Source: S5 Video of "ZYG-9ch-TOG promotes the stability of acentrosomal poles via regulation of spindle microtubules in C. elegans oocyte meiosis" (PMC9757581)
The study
C. elegans oocytes build meiotic spindles without centrosomes. The authors tag the microtubule-associated protein ZYG-9 with an auxin-inducible degron, so that adding auxin removes it from spindles that have already formed, and test what it does there.

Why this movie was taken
It is the no-auxin control for the acute depletion movies. The oocyte, arrested in Metaphase I by emb-30(RNAi), expresses degron::GFP::ZYG-9, GFP::ASPM-1 and mCherry::tubulin, and was dissected into control Meiosis Medium. Left panel: merge, with ASPM-1 (spindle pole marker) in green and tubulin (microtubules) in magenta. Right panel: the ASPM-1 (GFP) channel alone in gray. ZYG-9 also carries GFP, so it can contribute to this channel. Each frame is a maximum projection of 15 confocal planes 1 µm apart, taken every 30 s; the printed clock (min:sec) runs from 00:00 to 10:00. Scale bar 5 µm.

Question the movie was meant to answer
Without auxin, what happens over time to the spindle's shape and to the distribution of ASPM-1?

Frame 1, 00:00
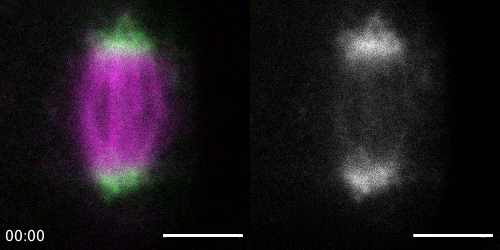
The oocyte is holding a finished, bipolar Metaphase I spindle, the baseline against which loss of ZYG-9 will be judged. With no centrosomes, C. elegans oocytes nucleate microtubules and sort them so that minus ends are gathered outward into poles. From other work, ASPM-1 lies upstream of dynein at these poles, and dynein is needed to keep them focused (PMC8963883). ZYG-9 belongs to the XMAP215 family, usually described as microtubule polymerases, but in these oocytes its loss raises microtubule levels, and it is needed for poles to coalesce and stay stable (PMC9851561). Because emb-30 encodes an APC/C subunit, its depletion blocks anaphase, so the spindle must maintain itself while its tubulin probably keeps turning over. Without auxin, ZYG-9 should persist, and the movie tests whether arrest, dissection and imaging alone disturb the structure.

At the start, microtubules form a barrel about 5.5 µm wide, with lengthwise bundles separated by dimmer lanes, probably where the unlabelled chromosomes sit. ASPM-1 is concentrated in two opposed caps, about 11 µm apart from tip to tip and 8 µm between centres, each broad where it meets the barrel and tapering outward, so minus ends are collected at just two poles. The weak GFP along the barrel could be sparse ASPM-1 or ZYG-9, since both carry the tag. No extra ASPM-1 focus is evident between the poles, and neither pole is split.

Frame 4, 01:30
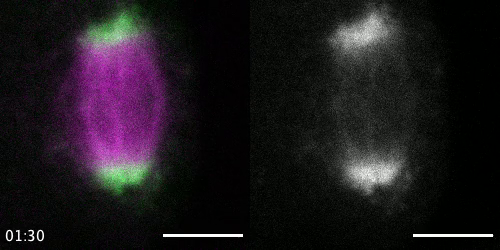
The oocyte is keeping its spindle bipolar while the poles are gently remodelled and the whole spindle rocks. ASPM-1 stays in two compact caps, and the distance between cap centres rises slightly, from about 8.1 to 8.6 µm, so minus ends remain gathered at the same two ends. The pole-to-pole axis swings by about 8° between 01:00 and 01:30. The caps are not rigid either: the upper one slants across its end of the barrel by 01:30, by roughly 20° more than the swing explains, and the opposite one loses most of its pointed tip and becomes blunter. This probably reflects microtubules being continually exchanged and re-sorted by motors, although a small tilt of the spindle in depth would also alter a projected cap and its spacing.

The barrel roughly keeps its width, but its lengthwise lanes blur and reappear in a different arrangement. Bundles may be shifting around the chromosomes, or the whole spindle may be rolling about its long axis; unlabelled chromosomes leave this open. Only the lower cap brightens, by roughly a third, while the upper stays about level; a change in depth could explain that, so it is not evidence for ASPM-1 recruitment. Neither pole splits or sheds a distinct focus.

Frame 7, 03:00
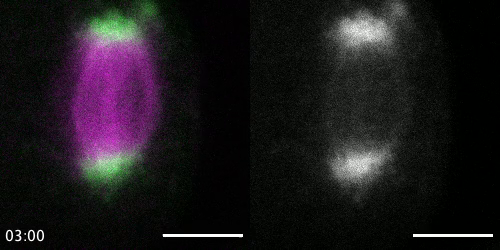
The spindle is still holding two poles, and their reshaping looks like reversible fluctuation rather than progressive loss of focus. The slanted ASPM-1 cap from 01:30 levels off. The opposite cap rounds up by 02:30 and then tilts across its end of the barrel, while the spindle axis rocks back by about 9° between 02:00 and 03:00. ASPM-1 stays concentrated at both ends, with the cap centres about 8.3 to 8.8 µm apart; the slightly shorter spacing at 03:00 is too small to call shortening. The microtubule barrel remains about 5.5 µm wide.

One new feature is a small, dim GFP patch just beyond one shoulder of the upper pole, faint at 02:00 and clearer by 03:00, about 2.3 µm from the cap centre. Tubulin accompanies it, several times brighter than on the opposite shoulder, so it is probably a small group of microtubules with its own minus ends, either strayed from the main cluster or lying separately. The main cap stays intact, so this is not a split pole. ZYG-9 could also contribute to the GFP. Whether the patch is drawn back in, probably by dynein-based sorting, would test how well this pole retains its microtubules.

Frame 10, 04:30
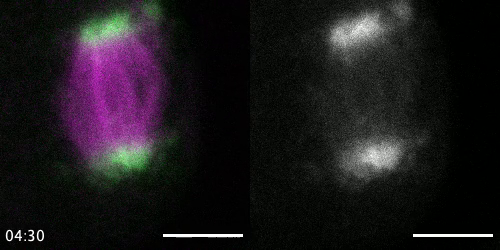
The oocyte is still keeping its spindle bipolar while the microtubule bundles between the poles become easier to tell apart. By 04:00 they stand apart around clear oval gaps, which probably hold chromosomes. The barrel itself is scarcely wider, about 5.8 µm against 5.2 to 5.4 µm at 03:00 and 03:30, and it has had this width before, so the array is not loosening. The bundles may be bowing around chromosomes, though a rolling spindle could also bring the gaps into view. The cap centres are slightly closer, about 7.8 µm apart, so modest shortening or tilt in depth is possible.

The pole-to-pole axis swings by roughly 10°, and both ASPM-1 caps slant in the sense expected from that swing, so part of their slant now reflects whole-spindle rotation. At the lower pole, ASPM-1 is compact at 03:30, then becomes uneven, with a bright cluster to one side and a dim skirt by 04:30. Minus ends there are probably less evenly gathered.

The small GFP patch beside the upper pole has not been drawn in, and sits about 3 µm from the cap centre. Its tubulin persists, which strengthens the case for a few microtubules outside the pole.

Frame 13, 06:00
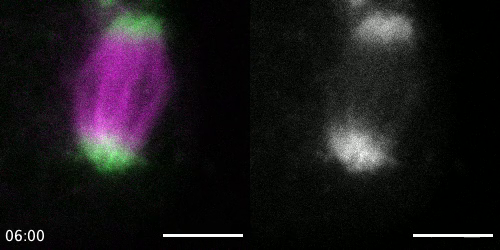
The spindle is turning as a unit while both poles stay gathered. Between 04:30 and 06:00 its axis swings about 20°, past upright to the opposite tilt, yet the ASPM-1 cap centres stay about 8 µm apart and the barrel stays between 5 and 5.5 µm wide, so the structure keeps its proportions as it moves.

The lower pole regains its order: ASPM-1 fills an even bowl by 05:00, a flat band at 05:30, then a thicker, tilted cap. Its unevenness at 04:30 was therefore transient. The upper cap falls to about a third of its signal at 05:00 and mostly recovers 30 s later. The oocyte's visible edge also shifts inward at 05:00 and stays there, so the pole probably moved partly out of the imaged depth rather than losing ASPM-1.

The small GFP patch is still not absorbed. It overlaps the upper cap at 05:00 without dimming as the cap does, so the two probably lie at different depths and have not merged. It sits over the cap at 05:30 and lies beyond the opposite shoulder at 06:00, still with tubulin. The patch moves one way and the pole the other. Spindle roll could explain this crossing and the shifting bundles, though the patch could also be an independent cluster sliding past the pole.

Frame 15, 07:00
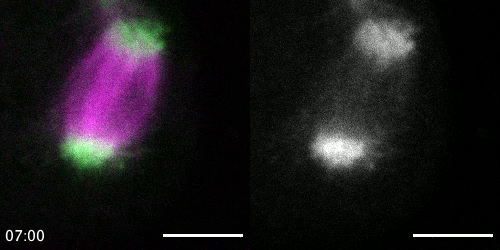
The spindle keeps turning and is probably also tipping in depth. Its axis swings roughly another 10° in the same direction, mostly because the lower pole moves sideways. The ASPM-1 cap centres close from about 7.7 to 7.2 µm while both caps look deeper or fuller and the projected barrel brightens. Foreshortening of an intact spindle would give all three changes, so true shortening need not be invoked. The barrel measures about 5 µm across, slightly narrower than before.

The lower cap changes by 06:30 from a thick, tilted mass into a more compact band and holds that shape, with its area only about a tenth smaller, so tighter packing of minus ends is possible but not shown. Faint GFP wisps remain beside it, perhaps a few peripheral microtubules outside the focus. The upper cap becomes deeper, patchier and ragged by 07:00, but it gains signal and ends about the same size as the lower one, which fits a pole tipped toward the viewer better than a pole losing its focus.

Beyond the upper shoulder, the GFP patch broadens against the cap at 06:30, then appears as a dim streak with tubulin at 07:00, partly cut off by the edge of the view. This still fits stray microtubules, and the main pole has not split.

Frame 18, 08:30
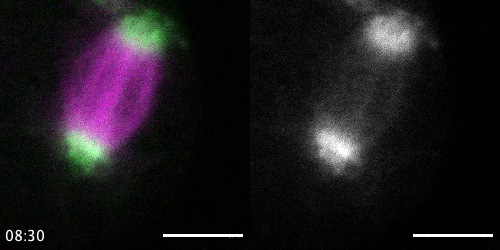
The spindle has nearly stopped turning, and both poles end the interval gathered, so their loose look was reversible. The pole-to-pole axis shifts only a few degrees. ASPM-1 cap centres stay between about 7.1 and 7.6 µm apart and the barrel stays just under 5 µm wide, so the structure is neither collapsing nor lengthening.

The upper cap, ragged at 07:00, extends a thin ASPM-1 spike from its outer shoulder at 07:30 and 08:00, then rounds into a smoother mass by 08:30 with only a wisp beside it. The lower cap spreads and frays by 08:00, then tightens into a smaller, bright mass by 08:30, its core lying roughly across the axis. Minus-end sorting, probably by dynein with ASPM-1, could recapture stray ends this way. Tilt in depth could contribute, because the caps look closest and the projected tubulin brightest at 08:00, just when the lower cap looks most spread.

A gap lies along one side of the barrel at 07:30 and 08:30, with bundles bowing around it, probably at a chromosome; it is fainter at 08:00, so some tilt or roll continues. The separate GFP patch beyond the upper pole remains unabsorbed, about 3.3 µm from the cap centre.

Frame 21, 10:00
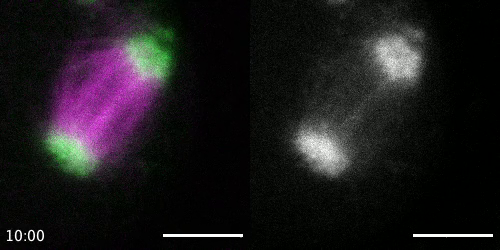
The oocyte ends the control recording with its spindle still bipolar, though the pause in turning at 08:30 was brief. The axis swings roughly another 13° in the same direction, while the ASPM-1 cap centres lie 7 to 7.6 µm apart and the barrel is about 5 µm wide. The upper pole now lies about 3 µm from the oocyte's visible edge and the lower pole has swung inward, away from the side edge it first lay parallel to, so forces are probably turning the spindle as a unit inside the cell.

Both poles keep changing shape without losing focus. The upper cap becomes wedge-like at 09:00, loosens into a notched mass by 09:30, then compacts, leaving a small knob at its outer shoulder; its nearly round outline suggests that this pole is seen partly end-on. The lower cap draws out one shoulder around a bright core at 09:30, then evens into a smooth oval. Bundles rearrange and the earlier side gap becomes less distinct, so some roll may have resumed. A faint GFP line follows a tubulin bundle at 10:00 and could be ASPM-1 or ZYG-9.

The separate patch remains beyond the upper pole, unabsorbed and now about 5 µm from the cap centre. Over ten minutes, then, arrest, dissection and imaging permit reversible pole remodelling. The projected spacing ends about a tenth shorter than at the start, which a tilt in depth could produce, and neither pole splits or disperses.

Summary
This oocyte keeps a bipolar spindle without centrosomes by holding microtubule minus ends in two clusters. Other work shows that dynein, with ASPM-1 upstream, keeps these poles focused (PMC8963883), and that ZYG-9 stabilises them while limiting microtubule levels (PMC9851561). emb-30 depletion blocks anaphase, so the spindle must maintain itself.

At 00:00, two tapering ASPM-1 caps, with centres about 8 µm apart, close a tubulin barrel about 5.5 µm wide. The spacing reaches about 8.8 µm at 02:00. The barrel stays between about 5 and 6 µm wide throughout, with bundles standing apart around probable chromosomes at 04:00. The poles repeatedly change shape and regather: the lower is uneven at 04:30 and even by 05:00, while the upper is ragged at 07:00 and smoother by 08:30. The axis rocks by up to about 10° until 04:30, then turns almost continuously one way by about 47°, ending 37° from its starting orientation. At 10:00 its caps are blunt and about 7.2 µm apart. Late in the movie, caps that look closer and deeper and a brighter projected barrel together point to a spindle tipped in depth, perhaps by about 30°. Continual microtubule exchange and motor sorting probably underlie the real remodelling.

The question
Without auxin, the spindle stays bipolar throughout, and ASPM-1 stays concentrated in one main cap at each end (00:00, 03:00, 06:00, 07:00, 10:00). Cap shape fluctuates reversibly, neither pole splits or disperses, and no ASPM-1 focus forms between them. Projected spacing ends about 10% below the start and 18% below its maximum, probably mostly from tilt. In the study's auxin movie of the same strain (S6), the spacing between pole signals falls by more than half within 7 minutes and the two later merge into one region, a far larger change.

The movie answers the question clearly for this oocyte over ten minutes: arrest, dissection and imaging alone do not destroy the poles. It is less clear for fine detail, because the projection hides tilt and ZYG-9 shares the GFP channel. One spindle cannot show how variable controls are.

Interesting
1. The stray GFP patch probably is not a fixed part of the upper pole. It carries tubulin from 02:00, does not dim when the pole dims at 05:00, and crosses to the opposite shoulder as the pole moves the other way. It lies 2 to 3 µm from the cap centre at 03:00 and 06:00 but about 5 µm away at 10:00. It may be a separate microtubule cluster; confidence is moderate, since the image edge cuts it off from 06:00 and it may not be one object throughout. Small ectopic poles near the spindle have been reported in zyg-9 mutants but not in their controls (PMC9851561), so partial loss of ZYG-9 function is one guess. A wider field with ASPM-1 and ZYG-9 in different colours would test this.

2. The spindle turns as a unit during arrest. From 05:00 the oocyte's visible edge changes far less than the spindle axis, so most of the turn is probably inside the cell, though rolling of a rounded oocyte is not excluded. Another control in this study (S4) turns end-on and back without losing its poles. Dynein drives spindle rotation in normal anaphase (PMC8963883), but this oocyte is arrested, so cytoplasmic flow is an alternative. Labelling the cortex and chromosomes, then depleting dynein, would help separate these.

3. The two poles loosen at different times, suggesting that each is focused locally. Confidence is low, because tilt explains much of it. Faster volumetric imaging, with photobleaching of ASPM-1 at one pole, would test independent remodelling and turnover.

